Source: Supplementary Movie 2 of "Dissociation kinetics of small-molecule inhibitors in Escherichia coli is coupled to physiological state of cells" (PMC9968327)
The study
The authors use live Escherichia coli to examine how small-molecule inhibitors that bind DNA interact with their target inside cells, and how this relates to cell growth and gene expression. Their main model inhibitor is the fluorescent DNA-binding dye Hoechst 33342; they also test other DNA-binding drugs.

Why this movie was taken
It tests one of those other drugs, netropsin, at the single-cell level. E. coli K-12 NCM3722 cells carrying an mCherry gene under the Ptet promoter (repressor TetR made constitutively) were incubated with 15 µg/mL netropsin for 4.5 h, then placed on a fresh MOPS minimal-medium 1.5% agarose pad with glucose, NH4Cl and 100 ng/mL aTc, which induces mCherry; netropsin is not listed among the pad's ingredients. Single panel: grey is phase contrast (cells dark), red is mCherry expression. Netropsin itself is not shown by any colour. 60× objective, 37 °C. The printed clock runs from 0 to 560 min over 29 frames (about 20 min apart if evenly spaced). Scale bar 10 µm.

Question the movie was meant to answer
After exposure to netropsin, what do individual cells do over time in terms of growth and mCherry expression, and how do the cells compare with one another?

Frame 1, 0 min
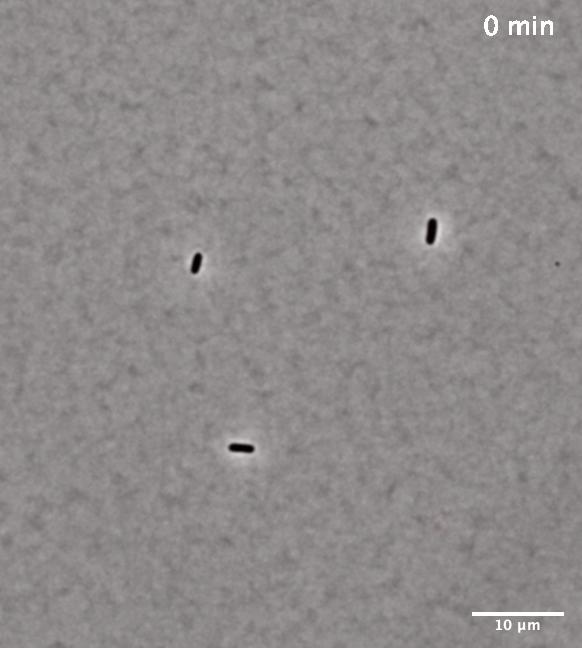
Three separate E. coli rods are starting out on fresh glucose medium after 4.5 h in netropsin, a drug known to lie in the minor groove of AT-rich DNA, where it can obstruct transcription and replication. In an unhindered cell, nutrients fuel elongation and division, while aTc diffuses in and pulls TetR off the tet operators so that RNA polymerase can transcribe mCherry. The reporter therefore asks whether a cell can still transcribe, translate and mature a new protein, and elongation asks whether it can still make biomass. Because the pad's listed ingredients include no netropsin, the movie probably follows how each cell copes with the drug it carries over, which depends on binding, efflux and dilution by growth.

At this point the cells show no detectable mCherry, as expected if induction has only just begun, since the protein also needs time to mature. All three are evenly phase-dark, so they have kept their dense cytoplasm and are not lysed, though this does not prove they are viable. They are short, about 2.3 to 3 µm, with no filaments, so the treatment has not left them elongating without dividing. Nothing yet distinguishes a cell that will recover from one that will not.

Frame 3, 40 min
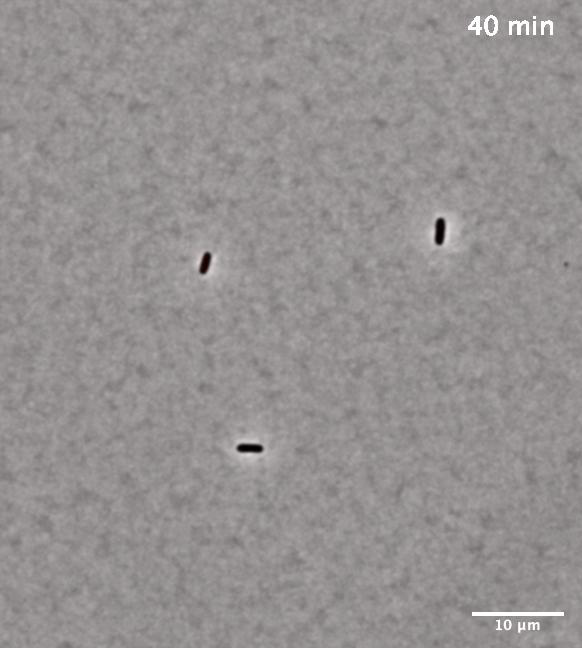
The shortest of the three cells is the first to make detectable mCherry, with a trace that starts to rise by 20 min and a faint signal along its body that is clear at 40 min. So aTc has reached this cell and relieved TetR repression, and enough of its transcription and translation machinery works to produce mature reporter. Its two neighbours show none, although they share the same inducer and medium. The difference therefore probably lies inside the cells, perhaps in how much netropsin each still has bound to its DNA, but slower aTc entry or a signal just below detection could also explain it.

Growth has not resumed to match. All three keep nearly their starting lengths: the expressing cell's few percent of elongation is no more than its neighbours show, and none divides. In other work, this strain doubles in roughly 40 to 45 min in glucose minimal medium, so the cells are strongly held back, by carried-over drug or by a lag after the transfer. Expression in the shortest cell thus precedes obvious growth.

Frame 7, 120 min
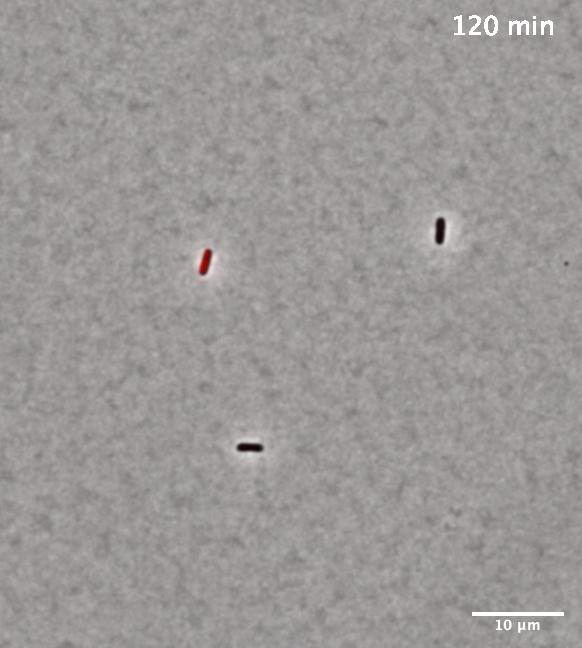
The shortest cell is now making mCherry steadily and has begun to grow, while its neighbours barely express and do not elongate. Its signal rises in every frame from 40 to 120 min as its length goes from about 2.5 to 2.9 µm, a gain of roughly 15-20%. That pace would mean a doubling time of several hours, so its growth is still strongly restrained.

By about 100 min both neighbours carry a very faint mCherry signal, yet stay near 2.9 µm. This weakens the idea that aTc had not reached them, and fits expression that was slow or below detection. Because they are not growing, they dilute mCherry hardly at all, so their dimness points to low production, probably from transcription hindered by netropsin on their DNA.

The leading cell may have kept less drug. If so, renewed synthesis could support efflux and growth, lowering drug per DNA further, but the movie cannot show this, since netropsin is unseen.

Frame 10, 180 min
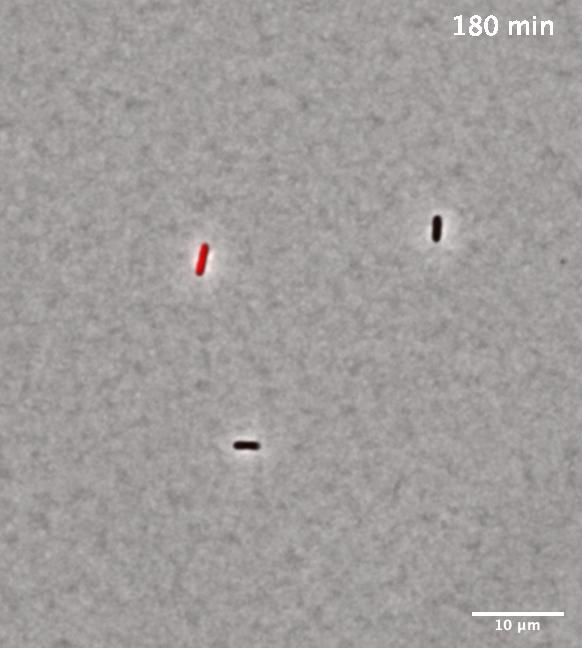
The leading cell is now escaping growth inhibition while its neighbours stay arrested. It lengthens from about 2.9 to 3.6 µm in 60 min, roughly 20-25%, and has become the longest of the three. This pace implies a doubling time near 3 h, faster than before 120 min though still several times slower than unhindered growth, and no division septum is visible.

Its mCherry brightens along the whole body even as growth dilutes it, so synthesis and maturation outpace dilution. Both neighbours remain dark and dense at about 2.9 µm, with at most a slight rise in mCherry. A shared lag after transfer therefore explains the difference less well than a persistent difference inside the cells.

Faster growth alongside stronger expression fits a self-reinforcing release: less drug on DNA permits more synthesis, and the added volume, DNA and efflux capacity would lower drug per DNA further. The same pattern could arise if this cell simply suffered less damage.

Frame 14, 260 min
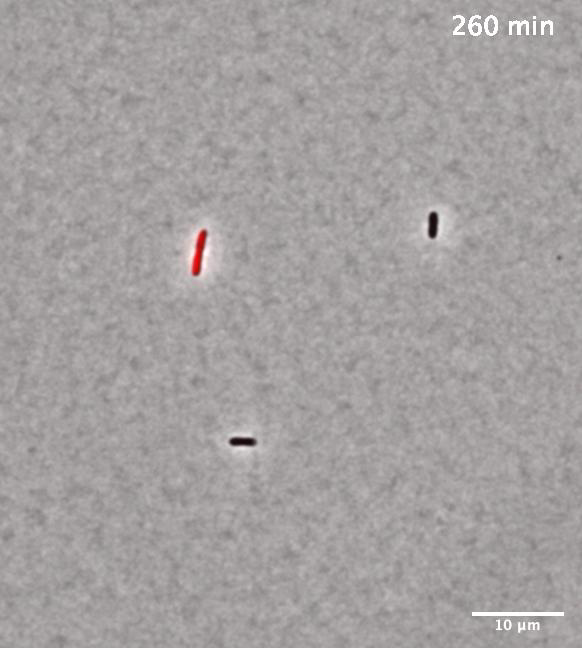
The leading cell has gone from recovering growth to preparing to divide, while its neighbours stay arrested. It elongates from about 3.6 to 5.1 µm in 80 min, roughly 40%, with the largest step in the last 20 min. The average implies a doubling time of about 2.7 h, still far slower than unhindered growth.

A slight waist is present by 240 min, and by 260 min this cell has a shallow constriction close to mid-cell, but the halves have not separated. In E. coli an FtsZ ring drives such constriction, usually once chromosome copies are segregating, so replication has probably progressed despite any remaining netropsin. The central placement gives no sign that chromosome segregation or division-site selection is disturbed.

Its mCherry stays bright as volume grows, so production roughly keeps pace with dilution. Both neighbours remain at about 2.9 µm, dense and almost without mCherry. The widening gap fits self-reinforcing release from the drug, but lasting damage in the neighbours would look the same.

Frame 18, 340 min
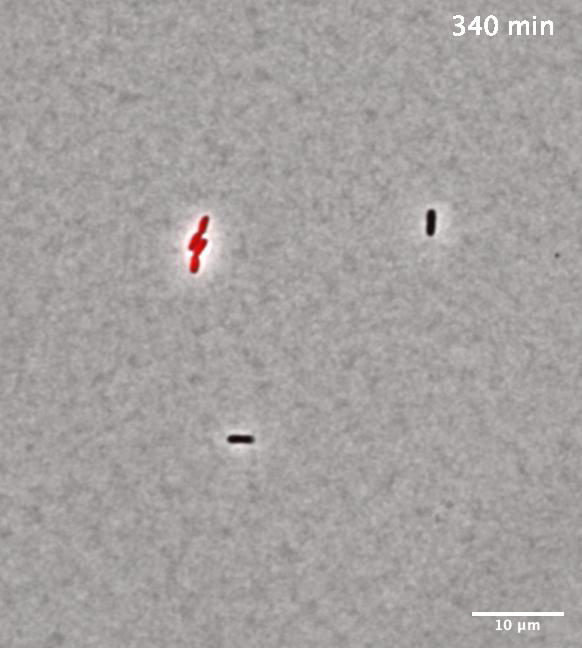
The leading cell has completed its first division and its lineage is growing somewhat faster. The septum deepens at mid-cell through 300 min, and by 320 min there are two daughters of nearly equal length, which slide alongside each other as they elongate. Equal partition suggests that division-site placement works normally in this recovering cell.

Total lineage length rises from about 5.1 to 7.7 µm in 80 min, implying a doubling time near 2.2 h, against about 2.7 h in the previous interval, so growth is still accelerating but only gradually. By 340 min each daughter, nearly 4 µm long, is already constricted. A second division so soon suggests that replication had run ahead of division during recovery, leaving extra chromosomes to partition.

Both daughters keep strong mCherry, with a modest dip around 300 min, so synthesis largely offsets dilution. Growth and division should also spread any remaining netropsin over more DNA. The neighbours stay dense, near 2.9 µm and almost without mCherry, so they remain arrested, whether by retained drug or by lasting damage.

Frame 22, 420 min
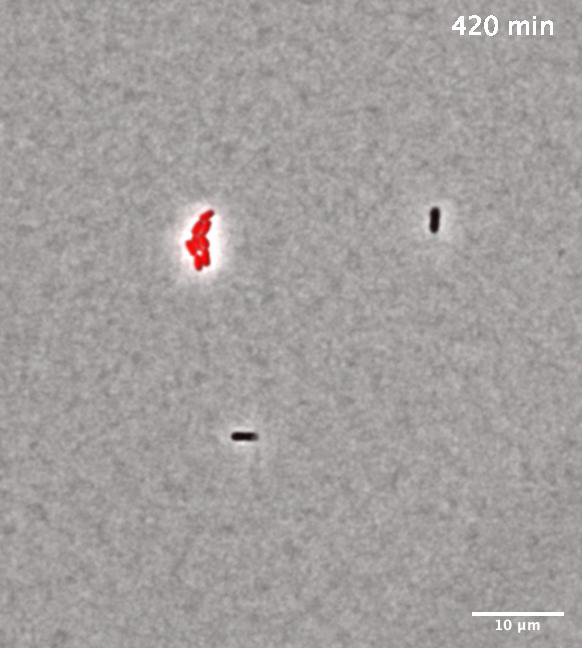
The recovering lineage is becoming a microcolony, and its growth is still accelerating. The constricted daughters complete division early in the interval, giving four cells by about 360 min, and another round follows, giving about eight by 420 min, though touching cells are hard to count. New cells slide past one another into a compact cluster as they elongate. Total lineage length rises from about 7.7 to roughly 13 µm, implying a doubling time near 105-110 min. That is faster than before but still slower than the roughly 65 min of the fastest lineages on similar pads after Hoechst or berenil, in other movies of this study.

Many cells are now only about 1.5 to 2 µm long, so division has caught up with growth, in line with replicated chromosomes having been ready to partition. mCherry brightens across the whole lineage despite faster dilution, so synthesis per volume has probably risen. All the descendants express it, so recovery is inherited, as expected if growth keeps lowering drug per DNA.

The neighbours neither grow nor gain mCherry beyond a trace. From about 360 min one becomes steadily paler at one pole while its outline keeps its length; that persistence makes a passing focus change unlikely, though tilt is possible. Neither has lysed.

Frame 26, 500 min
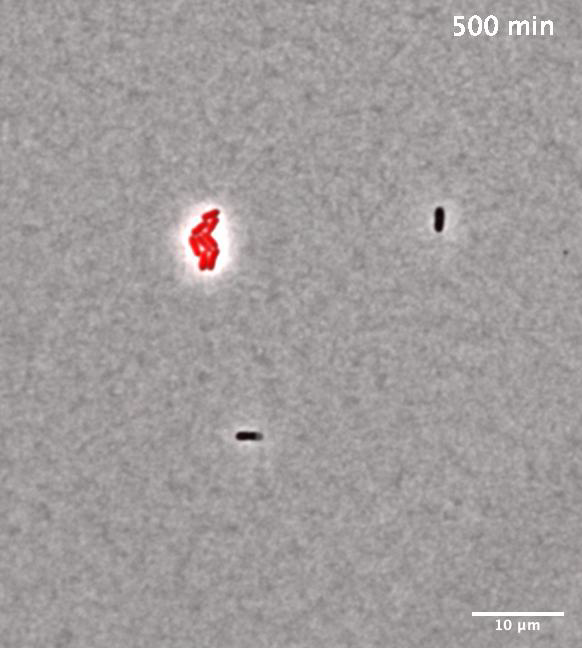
The recovered lineage keeps growing at first and then slows, while its cells keep their mCherry. It adds about 10% in the first 20 min, as fast as before, but only a few percent per 20 min after 440 min, so the whole interval brings about 25%. The roughly eight cells lengthen to about 2 µm or slightly more and pivot into a zigzag, becoming easier to tell apart, but no clear new round of division follows.

Self-reinforcing release from netropsin alone would predict continued acceleration, so another limit has probably appeared. Local crowding is an unlikely one, because much larger microcolonies kept growing after Hoechst or berenil in this study's other movies, though those were followed for only 4 to 5 h. Ageing or drying of the pad, oxygen shortage or accumulated light damage could slow the cells. Total mCherry rises about as much as cell area, so synthesis probably continues while growth slows, although the signal is close to the top of the display range.

Both neighbours stay non-growing with no more than a trace of mCherry. In one, the pale pole persists and becomes clearer, so its cytoplasm may be retracting from that pole or losing density, though tilt remains possible. The other stays evenly dense but is now about 5% shorter than at the start of recovery.

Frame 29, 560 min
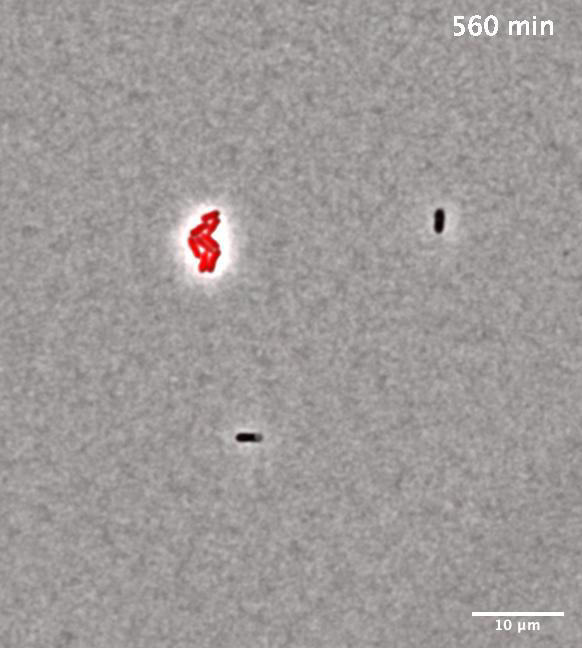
The recovered lineage has slowed almost to arrest: its roughly eight cells gain only about 8% from 500 to 560 min, a pace that would take many hours to double, and none clearly divides. An hour without resumed growth makes a brief pause unlikely, and because the slowdown came after vigorous recovery, a late limit such as pad conditions or light damage remains more likely than returning netropsin inhibition. mCherry persists but no longer clearly accumulates, and the cells at one end of the cluster are dimmer than the rest, so net synthesis has probably fallen along with growth.

Both neighbours remain non-growing with no more than a trace of mCherry. In one, the pale pole now has a sharper border and takes up about a quarter of the cell while the outline keeps its length. This favours cytoplasm withdrawn from that pole inside an intact envelope over tilt, and suggests that this cell may be failing. The other has become a little shorter and slightly wider than earlier, without losing density, which could be a slight tilt.

Over the whole movie, expression and growth rose together in one cell and stayed low or off in two. That fits a self-reinforcing, all-or-none escape from netropsin, but three cells, with the drug unseen, cannot rule out unequal initial damage.

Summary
Netropsin binds AT-rich DNA and can block transcription and replication, so a cell's recovery depends on how much drug stays bound and how well it can dilute or export it. Three short, dense E. coli rods began on fresh medium without detectable mCherry. By 20 to 40 min one made mCherry, showing that aTc had induced the promoter and that gene expression worked. It grew slowly at first (about 2.5 to 2.9 µm by 120 min), reached about 5.1 µm with a mid-cell constriction by 260 min, and divided into equal daughters by 320 min. Its lineage accelerated to a doubling time near 105-110 min, giving about eight bright cells by 420 min, then slowed from about 440 min and grew only about 8% in the last hour. Its two neighbours never elongated or divided and made only a trace of mCherry. These fates fit a feedback in which less drug on DNA allows more synthesis and growth, and growth lowers drug per DNA further. Netropsin was never seen, so this remains an inference.

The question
After netropsin exposure, cells sharing one pad followed opposite courses. One expressed mCherry, grew and founded a microcolony, while two stayed non-growing and nearly non-expressing. Expression and growth therefore went together in each cell, with detectable expression coming first in the recovering one. The split is visible at 120 min, strong by 260 min and unmistakable at 420 and 560 min. The study's Hoechst and berenil movies show the same split. In the Hoechst movie the cell that never grows or expresses mCherry is the one visibly loaded with dye from the start, which supports retained drug by analogy. The movie answers the question clearly for these three cells, but only partly in general. It cannot give the fraction that recovers, show two stable states, or separate retained drug from unequal damage, and there is no untreated control.

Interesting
1. The recovered lineage slows after about 440 min and has almost stopped by 560 min, with only about eight cells. Larger microcolonies in the Hoechst and berenil movies were still growing at 240 and 280 min, so local crowding is an unlikely cause; pad ageing, oxygen or nutrient shortage, light damage or renewed drug inhibition remain possible. I am confident of the slowdown but not its cause. Untreated cells on the same pad, reduced illumination and microfluidic medium flow would help separate these.

2. One arrested cell develops a pale pole, visible from about 360 min and sharply bordered at 560 min, when it takes up about a quarter of the cell. Its cytoplasm may have withdrawn from the envelope; plasmolysis at the cell tip is known from E. coli envelope mutants (PMC8386018). This may mark late failure. I am confident of the change, less of its meaning; membrane and periplasmic labels with propidium iodide would test it.

3. Both neighbours gain a trace of mCherry by about 80 to 100 min, which then neither grows nor disappears. An arrested cell in the berenil movie shows no such rise. Expression may have leaked briefly or very slowly and then stalled, leaving stable protein in cells that do not dilute it. I have moderate confidence in the trace but low confidence in its cause, because display scaling or autofluorescence could mislead. Raw, background-corrected fluorescence, bleaching controls and a second aTc-independent reporter would test this.

